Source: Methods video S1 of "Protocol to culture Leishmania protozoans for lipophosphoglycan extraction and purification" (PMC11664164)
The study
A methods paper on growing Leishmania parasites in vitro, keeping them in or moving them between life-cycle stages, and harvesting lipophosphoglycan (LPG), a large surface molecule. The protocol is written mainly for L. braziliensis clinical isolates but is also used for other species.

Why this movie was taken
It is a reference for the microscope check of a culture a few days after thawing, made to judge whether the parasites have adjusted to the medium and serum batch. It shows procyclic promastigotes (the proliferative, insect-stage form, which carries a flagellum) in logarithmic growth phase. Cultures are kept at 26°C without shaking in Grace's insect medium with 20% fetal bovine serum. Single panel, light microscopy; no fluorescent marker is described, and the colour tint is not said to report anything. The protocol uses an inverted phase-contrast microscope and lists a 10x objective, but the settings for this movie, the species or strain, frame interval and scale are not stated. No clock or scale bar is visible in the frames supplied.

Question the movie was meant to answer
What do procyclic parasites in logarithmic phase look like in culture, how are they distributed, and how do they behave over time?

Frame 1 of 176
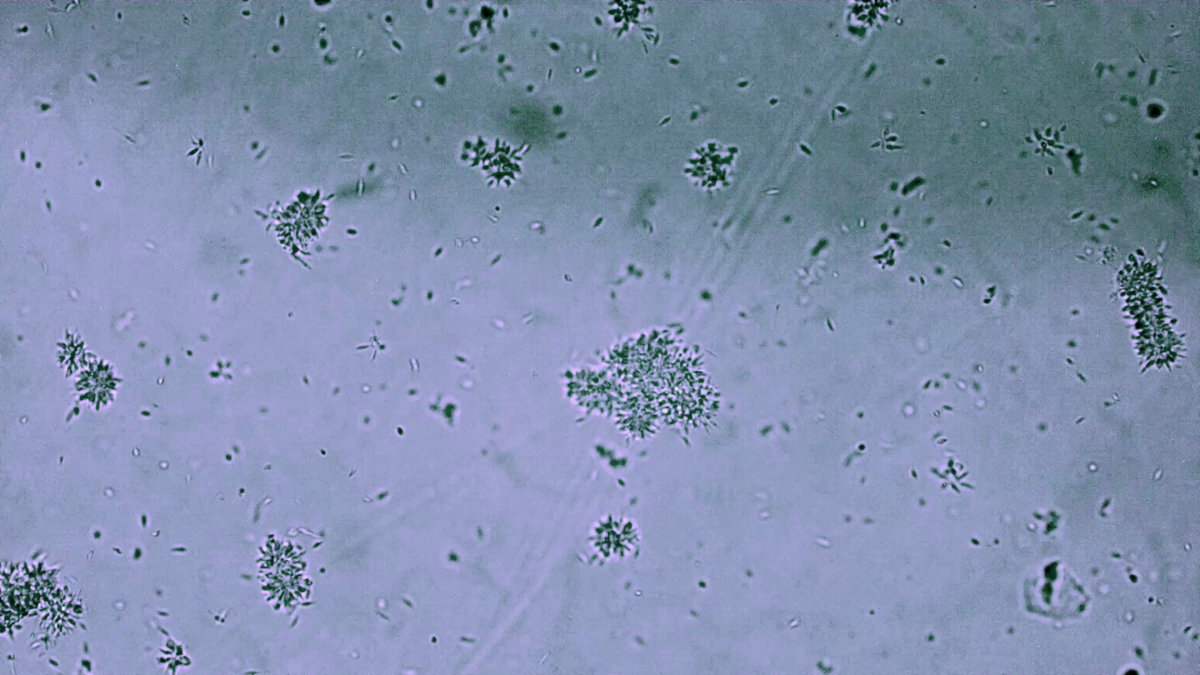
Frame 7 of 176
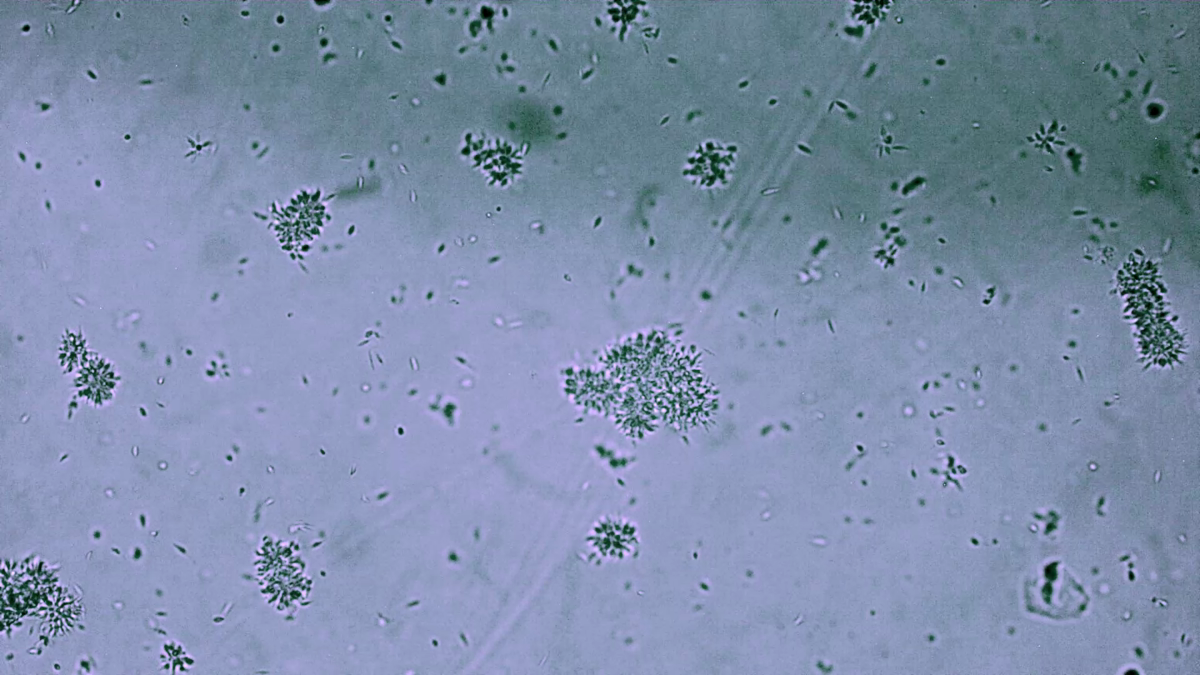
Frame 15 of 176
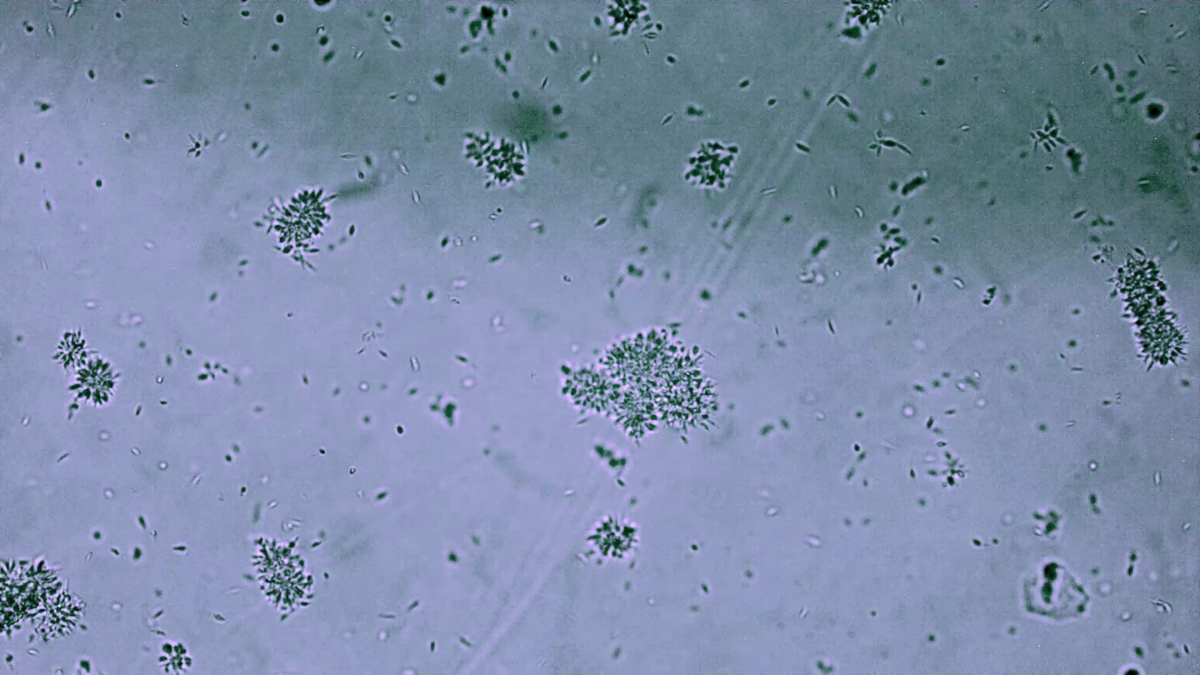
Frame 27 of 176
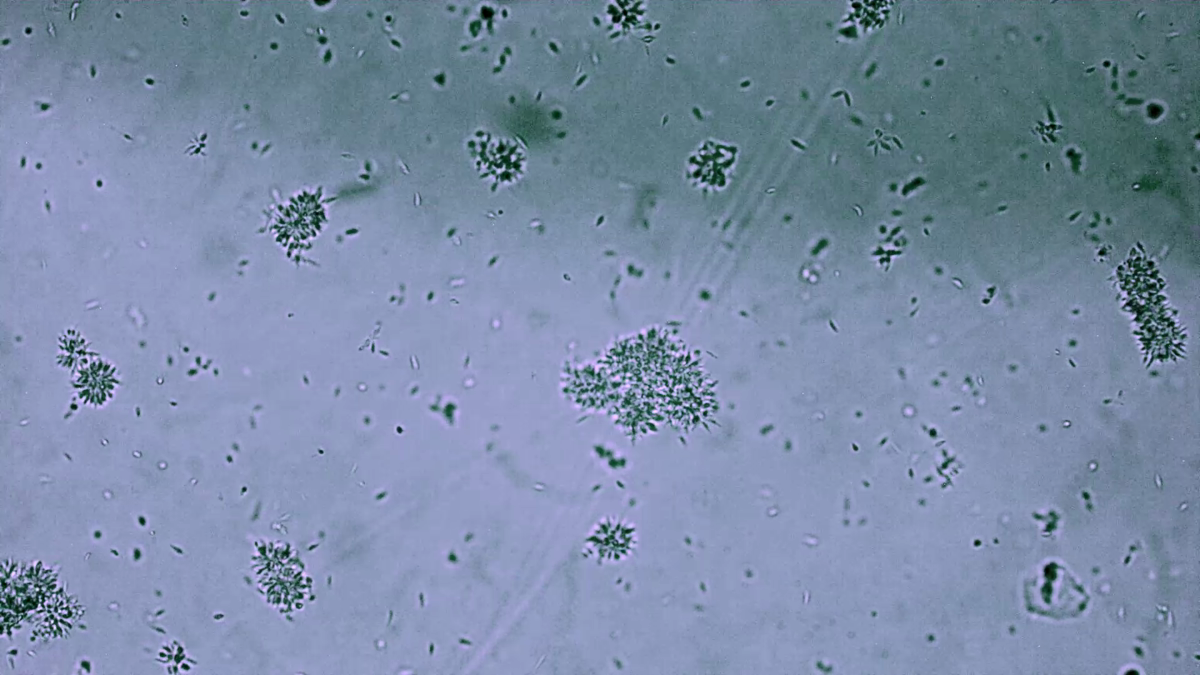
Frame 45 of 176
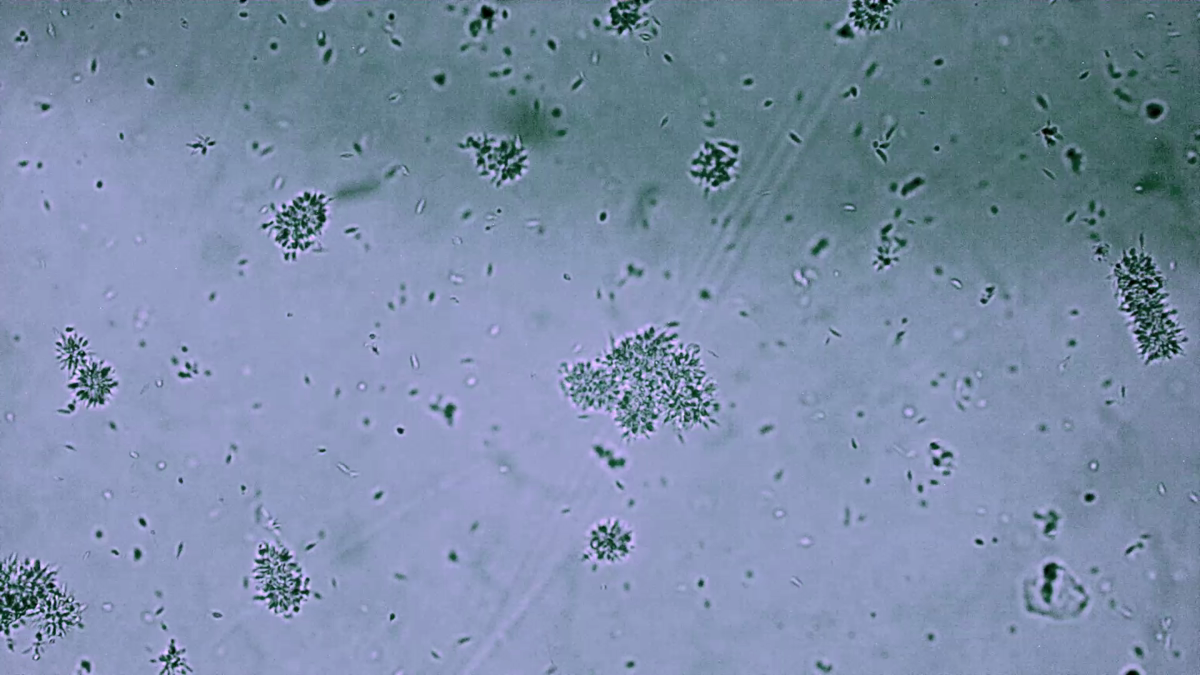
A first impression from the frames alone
A bottle-brush rosette turns slowly and steadily in one direction. Seen: bodies project sideways along a line rather than from one point, and the whole rod turns by roughly a quarter of a right angle or slightly more (earlier estimate about 27 degrees), its upper end moving toward the field centre and its lower end the other way, with its shape kept. Inference: a linear core could be several rosettes fused in a row, a rosette elongating as daughters are added, or cells attached along a fibre. Sustained turning implies a persistent torque, from unbalanced flagella or from shear; the frames do not separate these.

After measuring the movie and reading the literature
Rod-shaped parasite cluster turns, but not steadily
One rod-shaped cluster of Leishmania cells turned about 20 to 28 degrees nearly as a rigid body while settled objects around it stayed still, but it sped up late in the movie and 6 of 10 neighbouring clusters also turned, some each way, so it does not look like a special one-way rotor; what drives the turn was not tested.

What drives this turn was not tested: the movie has no suspended beads, no immobilised cells and only one rod. What follows separates what is seen from what is inferred.

Growing Leishmania promastigotes gather in rosettes with the flagella toward the centre (PMC6687205). One cluster at the right edge is a rod instead: cell bodies stick out along both flanks and fan out at the ends.

The turn is real. Registering the rod's outline gives about 28 degrees, and its two halves, registered separately, agree. Two other methods gave 20-21 degrees. Debris in the same field stayed within about a pixel and 3 degrees. Mean length holds to about 1% between quarters, and no roll about the long axis was found by a measurement that recovered a known test shift.

It is not steady. By outline the rod turned 0.05 degrees per frame before frame 80 and 0.25 after, with 4 of 17 ten-frame steps reversed. By flow the second half is only twice as fast as the first.

Nor is it alone. By flow, 6 of 10 other clusters turned more than 7 degrees, 4 opposite to the rod and 2 with it; the other four stayed near the error. These values are less certain than the rod's: the outline method disagrees for several of them, and three are cut by the frame edge. Both senses still argue against a field-wide swirl and a shared handedness. Small dark objects near the rod hardly moved, and fitted rotation was near zero within 250-400 pixels, but they may be settled on the plate and the estimate within 150 pixels is too loose to exclude local flow.

The most economical reading, inferred, is that many cells pushing with no common timing leave a small, wandering net torque, as described for choanoflagellate colonies (PMC7616083) and Caulobacter rosettes (PMC7568532). Against a purely random version, the rod's turn is persistent. A small satellite cluster joined to the upper end by thin processes may contribute; bridging is clear around frames 60-84, near the speed-up, but it largely moves with the rod.

Why the cluster is a rod is also untested. Neighbouring double clusters make fusion plausible; no fibre is seen, though a related parasite makes long polymer fibres (PMC10957890).

The source paper says only that healthy cultures are motile and form rafts; Figures 1 and 3 do not show the rod. The stationary-phase movie has none visible. I found no report of a turning rod-shaped Leishmania rosette. This is one unscaled, untimed instance of a known kind of behaviour.

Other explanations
1) Local flow close to the rod, about 0.2. For: clusters also drift; within 150 px the fitted rotation is 0.054 deg/frame with 95% -0.094 to 0.300 on 17 tracks, too loose to decide. Against: unmoved particles and both senses of turning, but those particles may be stuck to the plate or out of plane.
2) Pull or push by the small satellite cluster at the upper end, about 0.15. For: thin processes bridge the gap around frames 60-84, near when turning speeds up. Against: one coincidence; in the rod's frame the satellite moves only about 9 px, so it may be carried along.
3) Handed torque from the fixed beat polarisation of Leishmania flagella, about 0.04. Against: 4 clusters opposite and 2 the same sense as the rod.
4) Stage rotation, drift or splice, under 0.01: debris fixed, no jump in frame differences.
Origin of the rod form: end-to-end fusion, elongation by division, or attachment along a fibre. Untested. Weak hints of fusion: one bottom-left cluster looks like two joined foci and the left cluster is a touching pair. No fibre is visible.

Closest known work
Nearest: PMC7616083 (opened, passages), choanoflagellate rosettes as aggregate random walkers whose uncorrelated flagella sum to a net velocity and torque. Same: turning of an aggregate. Differs: free-swimming colonies formed by division, other organism, cause actually analysed.
PMC7568532 (opened, passages): Caulobacter rosettes rotate and roll; one motor can suffice. Differs: bacteria, rotary motors; our rod does not roll.
PMC6687205 (opened, passages): Leishmania promastigotes divide as rosettes with flagella toward the centre. Differs: no rod or turning in the passages read.
PMC7595685 (opened, passages): fixed polarisation of the asymmetric Leishmania beat. Differs: single cells.
PMC10957890 (opened, passages): Lotmaria passim log-phase rosettes and long polymer fibres, a lead for a fibre core. Differs: species; no turning rod.
PMC8827483 (opened by search): no match for rosette, clump or aggregate.
Left as new: one example of a rod-shaped Leishmania rosette turning as a near-rigid body, cause unknown. My searches cover titles and abstracts of open papers only.

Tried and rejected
Moment-based angle: not used as primary because the satellite and edge cells made the mask jump. Single-template registration of rounder clusters: jumps of tens of degrees, so replaced by incremental flow with a synthetic control; the two disagree for several clusters, as reported. Rolling about the long axis: none found, control passed. Counting fused rosettes from width lobes and orientation: one shallow waist, core too incoherent. Shear from neighbouring tracks: no co-rotation at 250-400 px, inconclusive at 150 px. Persistence: mean square 5.1 at lag 10 and 166 at lag 80, variance after removing the mean 2.7 to 30.6; one trajectory cannot give a persistence time.

